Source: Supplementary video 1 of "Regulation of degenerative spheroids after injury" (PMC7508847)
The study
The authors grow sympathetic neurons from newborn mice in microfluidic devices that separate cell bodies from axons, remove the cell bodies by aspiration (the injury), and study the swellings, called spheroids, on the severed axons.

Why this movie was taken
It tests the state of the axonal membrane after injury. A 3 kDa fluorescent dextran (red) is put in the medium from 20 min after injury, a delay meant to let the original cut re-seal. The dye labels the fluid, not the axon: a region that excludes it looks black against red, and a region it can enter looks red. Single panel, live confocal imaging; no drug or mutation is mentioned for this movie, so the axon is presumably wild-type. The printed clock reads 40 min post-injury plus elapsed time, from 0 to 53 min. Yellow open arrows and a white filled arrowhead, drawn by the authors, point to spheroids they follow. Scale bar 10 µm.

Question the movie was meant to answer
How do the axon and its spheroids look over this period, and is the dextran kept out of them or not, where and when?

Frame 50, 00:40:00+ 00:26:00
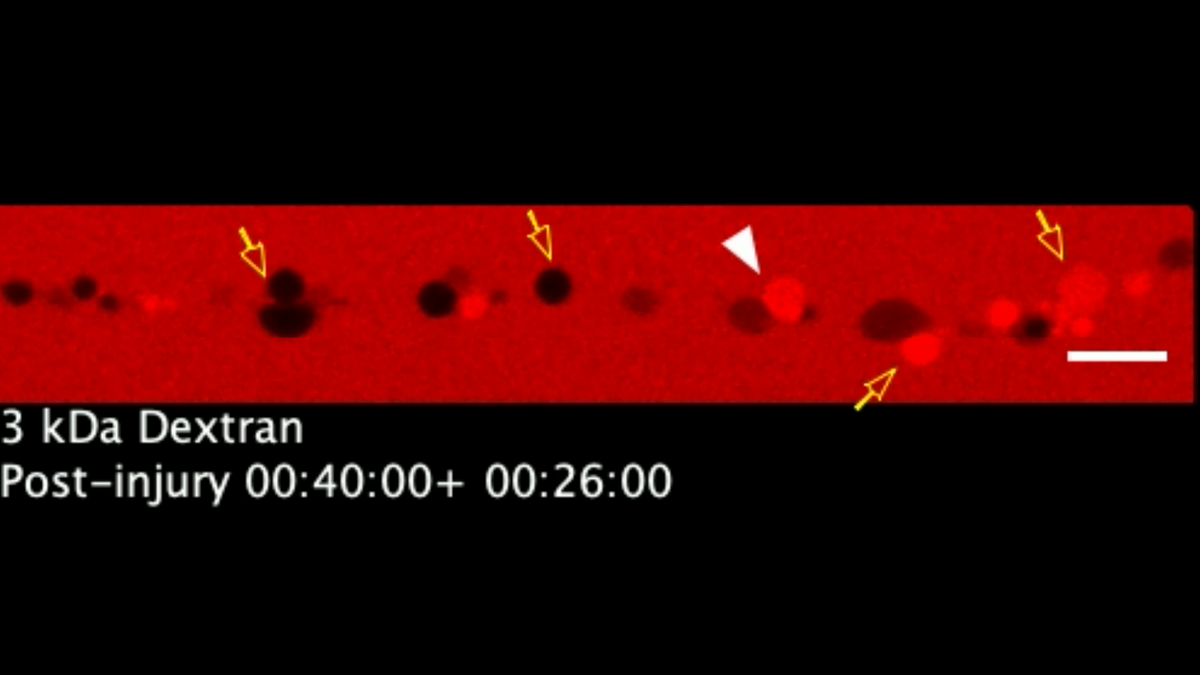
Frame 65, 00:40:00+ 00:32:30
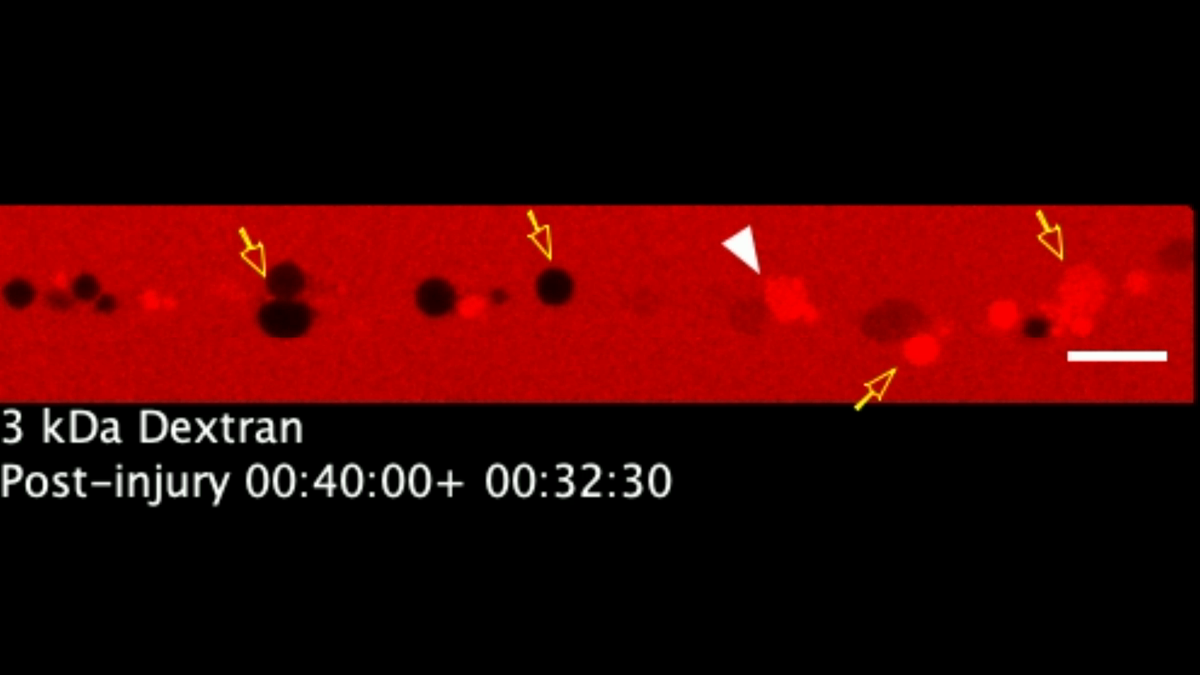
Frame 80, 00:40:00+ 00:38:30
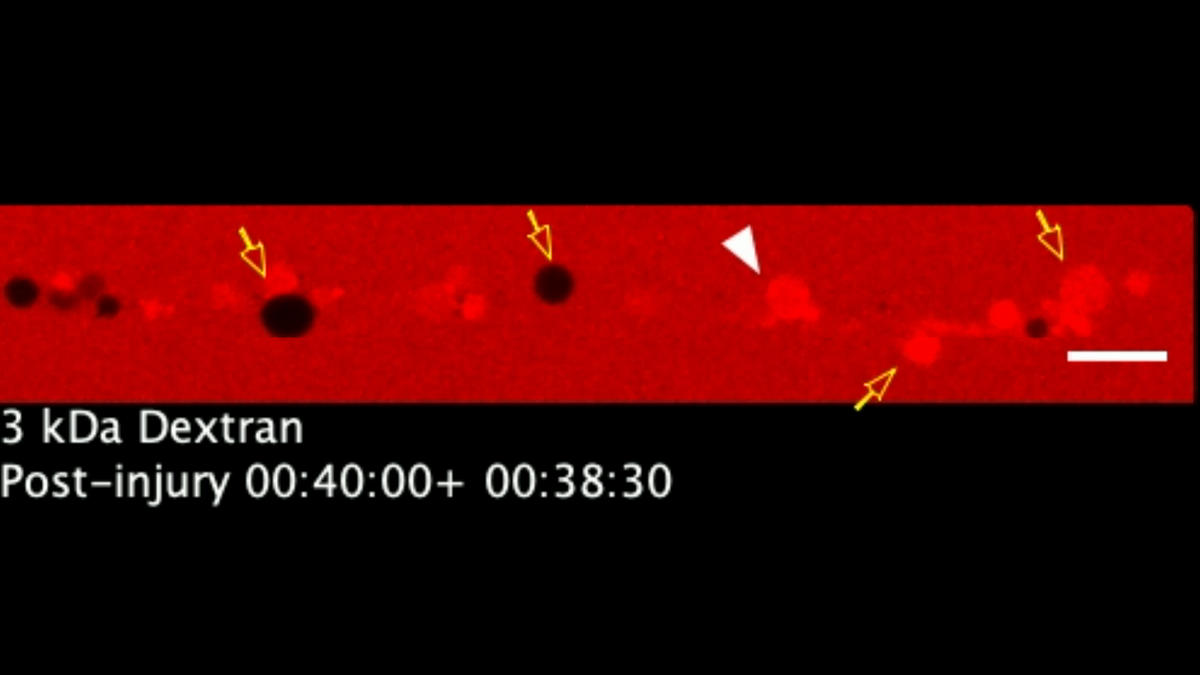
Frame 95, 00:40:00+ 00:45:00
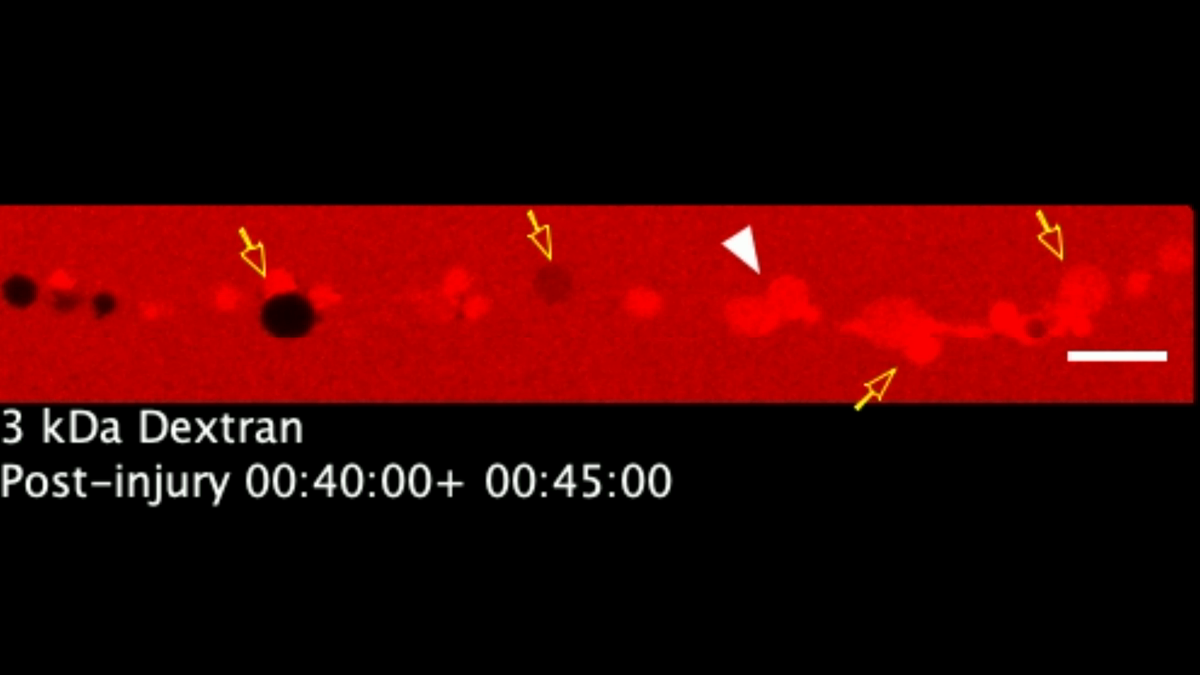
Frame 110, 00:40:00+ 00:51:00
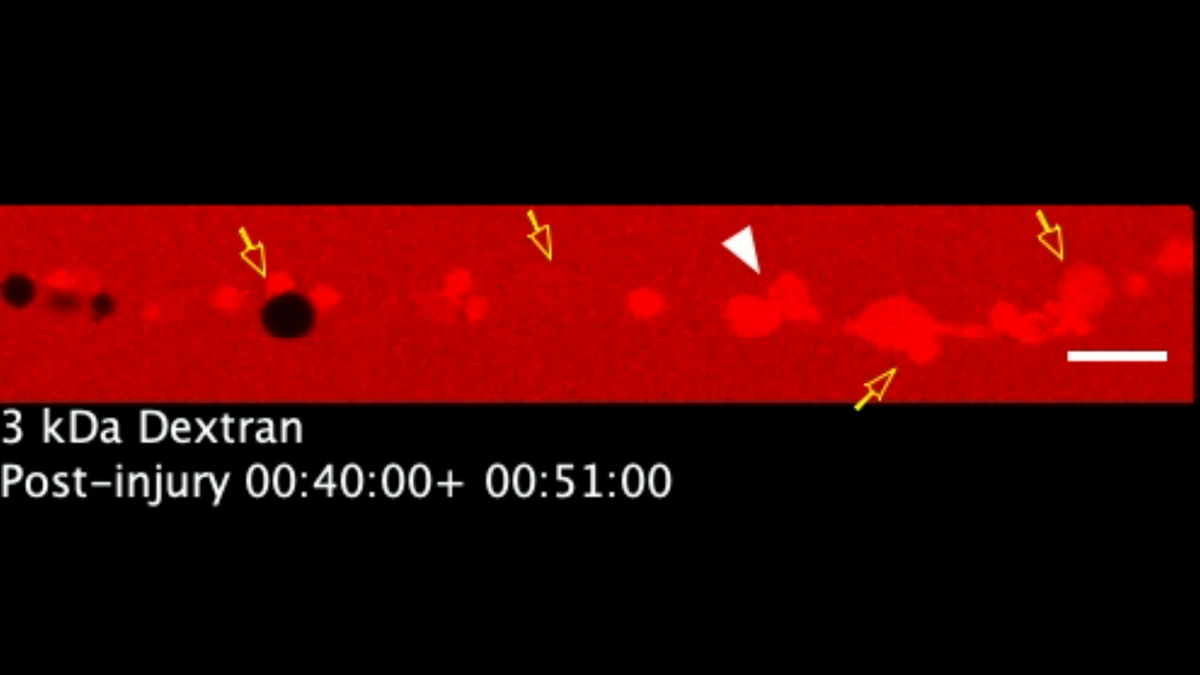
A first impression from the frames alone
A small dextran-excluding inclusion appears inside a spheroid that has just equilibrated. Seen: when the large oval matches the medium, at 38:00 and 38:30, a dark spot about 1 µm across remains within its former outline. It is gone by 39:30. Inference: the outer membrane may have leaked while an inner membrane-bound compartment, such as a swollen mitochondrion, vacuole or multivesicular body, still excluded dye. The moment of matched contrast would be the only time such a body shows. Its loss could be its own opening, movement out of focus, or masking as the oval brightens. A small bead above or below the oval is an alternative.

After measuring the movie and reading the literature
Moving dye-free speck inside a leaking axon swelling
In one swelling on a cut nerve fibre, seen in one movie, a speck under one micrometre wide that still keeps dye out is seen at changing places within the swelling's outline just after the swelling has let dye in; what it is, and whether it is truly inside, is untested.

What could not be tested comes first. There is one movie, no z-stack and no organelle marker, so neither the depth nor the identity of the speck can be settled. The repeat test that could be run, other filled spheroids in the same movie, went against generality: a moving speck is found in 1 of 5 testable spheroids.

Within that one oval the observation stands. As the oval reaches the level of the medium a dark point 0.8-0.9 µm wide appears, 18-23% below its surroundings. It scores 6.2 at 38:00 and 7.7 at 38:30, and a like point scores 8.0 at 40:00. Medium in 101 unique frames never exceeds 5.0, the medium directly above the oval 4.9, and four gaps along the axon line 4.6. Frames 78 and 83 are copies, so three exposures are secure. Those at 39:00 and 40:30 are marginal, since the bright oval gives a chance-like 5.3 at frame 90.

The point is not still: it shifts 0.8 µm in 30 s, and the 40:00 point lies 3 µm further right, while the bead beside it hardly moves. A fixed bead in the light path is therefore unlikely. The first reader's idea that it shows only at matched contrast fails, as the oval is 11% brighter than medium at 40:00. Spots of the secure depth, inserted by computer, are recovered at 37:30 and 39:30 in 98-100% of trials, so the real one was then out of plane, fainter or gone. One body or two cannot be told.

The best reading (inference, about 0.5) is a small particle or organelle still closed to 3 kDa dextran in a leaky spheroid. Debris just above or below the oval is the main rival (0.3). Mitochondria gather in such swellings before they burst and admit this dye (PMC8612704), so an organelle that outlasts the outer membrane would be no surprise.

The source paper does not report the speck in anything I read. Its Fig. 4f prints this very field at an earlier time, with the oval evenly dark. The same panel does show, unremarked, a black core in a dimmer shell at the right. In the movie that core stays at about 0.31 of medium after its left surround has equalled it. Overlapping spheroids would explain that equally well. The authors' 2019 rupture paper was not open.

I rate this a confirmed but single, modest instance of an expected thing.

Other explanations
1. Debris or a bleb in the medium just above or below the oval, about 0.3. For: no z data. Against: no equal peak in the medium boxes (101 frames), above the oval (47 frames) or in four axon-line gaps.
2. Two separate bodies (38:00-39:00 and 40:00-40:30), about 0.35; it cuts across the main reading and rival 1. For: gap at 39:30, 3 µm jump. Against: similar size and depth.
3. A fixed bead or axon in the light path, about 0.05. Against: 0.8 µm in 30 s while the neighbour bead hardly moves.
4. Noise or compression, about 0.05 for the three secure exposures; a block seam lies at y about 337, not at the speck. The marginal exposures could be noise.
5. A dense aggregate without a membrane: not separable from an organelle here.
6. Loss by the body's own opening to dye: not supported if the 40:00 speck is the same body; otherwise untested.

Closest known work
PMC8612704 (opened by passages), nearest: severed mouse sensory axons; mitochondria accumulate in swellings; swellings exclude 3 kDa dextran, then burst and admit it. Left as new: a dye-excluding speck seen moving within one already-filled spheroid; no such body is described in the passages read.
PMC7508847 (source, opened): same movie; whole-spheroid filling; core-in-shell printed in Fig. 4f without comment.
PMC11581001 (opened by passages): spheroids contain aberrant organelles and aggregates; no dextran inclusion in passages read.
PMC8341626 (search opening only): negative contrast with extracellular dye, other tissue.
PMC6880466 (the 2019 spheroid-rupture paper): tried, not open, so the likeliest prior place is unchecked.

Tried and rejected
Went against the reading: (a) a search of 13 filled regions gave a moving speck only in the oval. Five are testable (broad, 10 or more near-match frames, median z above 1): oval 1; lower-left of arrowhead 0, its two hits (f69, f71) sit at one edge beside a bright bead; right arrow 0; cluster filled at f77 0, with one z 5.0 peak at f110; arrowed spheroid at x=552, 0. The choice of five was made after seeing the results. Of the other eight, six small or bright regions gave a filter response biased low (arrowhead median 0.6, the rest negative), so their zeros count for little; the upper-left region (283,270) had 8 hits but is mixed with medium and beads and was not read; the core's hits are the core itself. (b) Oval peak z 5.3 in f90, so z near 5 in a bright oval is not secure. (c) z 5.5 at (911,306) in f73 and 4.4 at (905,333) in f74, at the oval's edge while still dark; not claimed. (d) f77 and f82 negative. (e) Whole-panel search swamped by gaps between beads and arrow edges.
Fixed dark points by the f77 cluster: (458,315) stays at 0.86-0.94 of medium, so is not merely a gap, but may be a small bead; (461,297) rises to 1.17. First noise estimate included the black edge; redone.

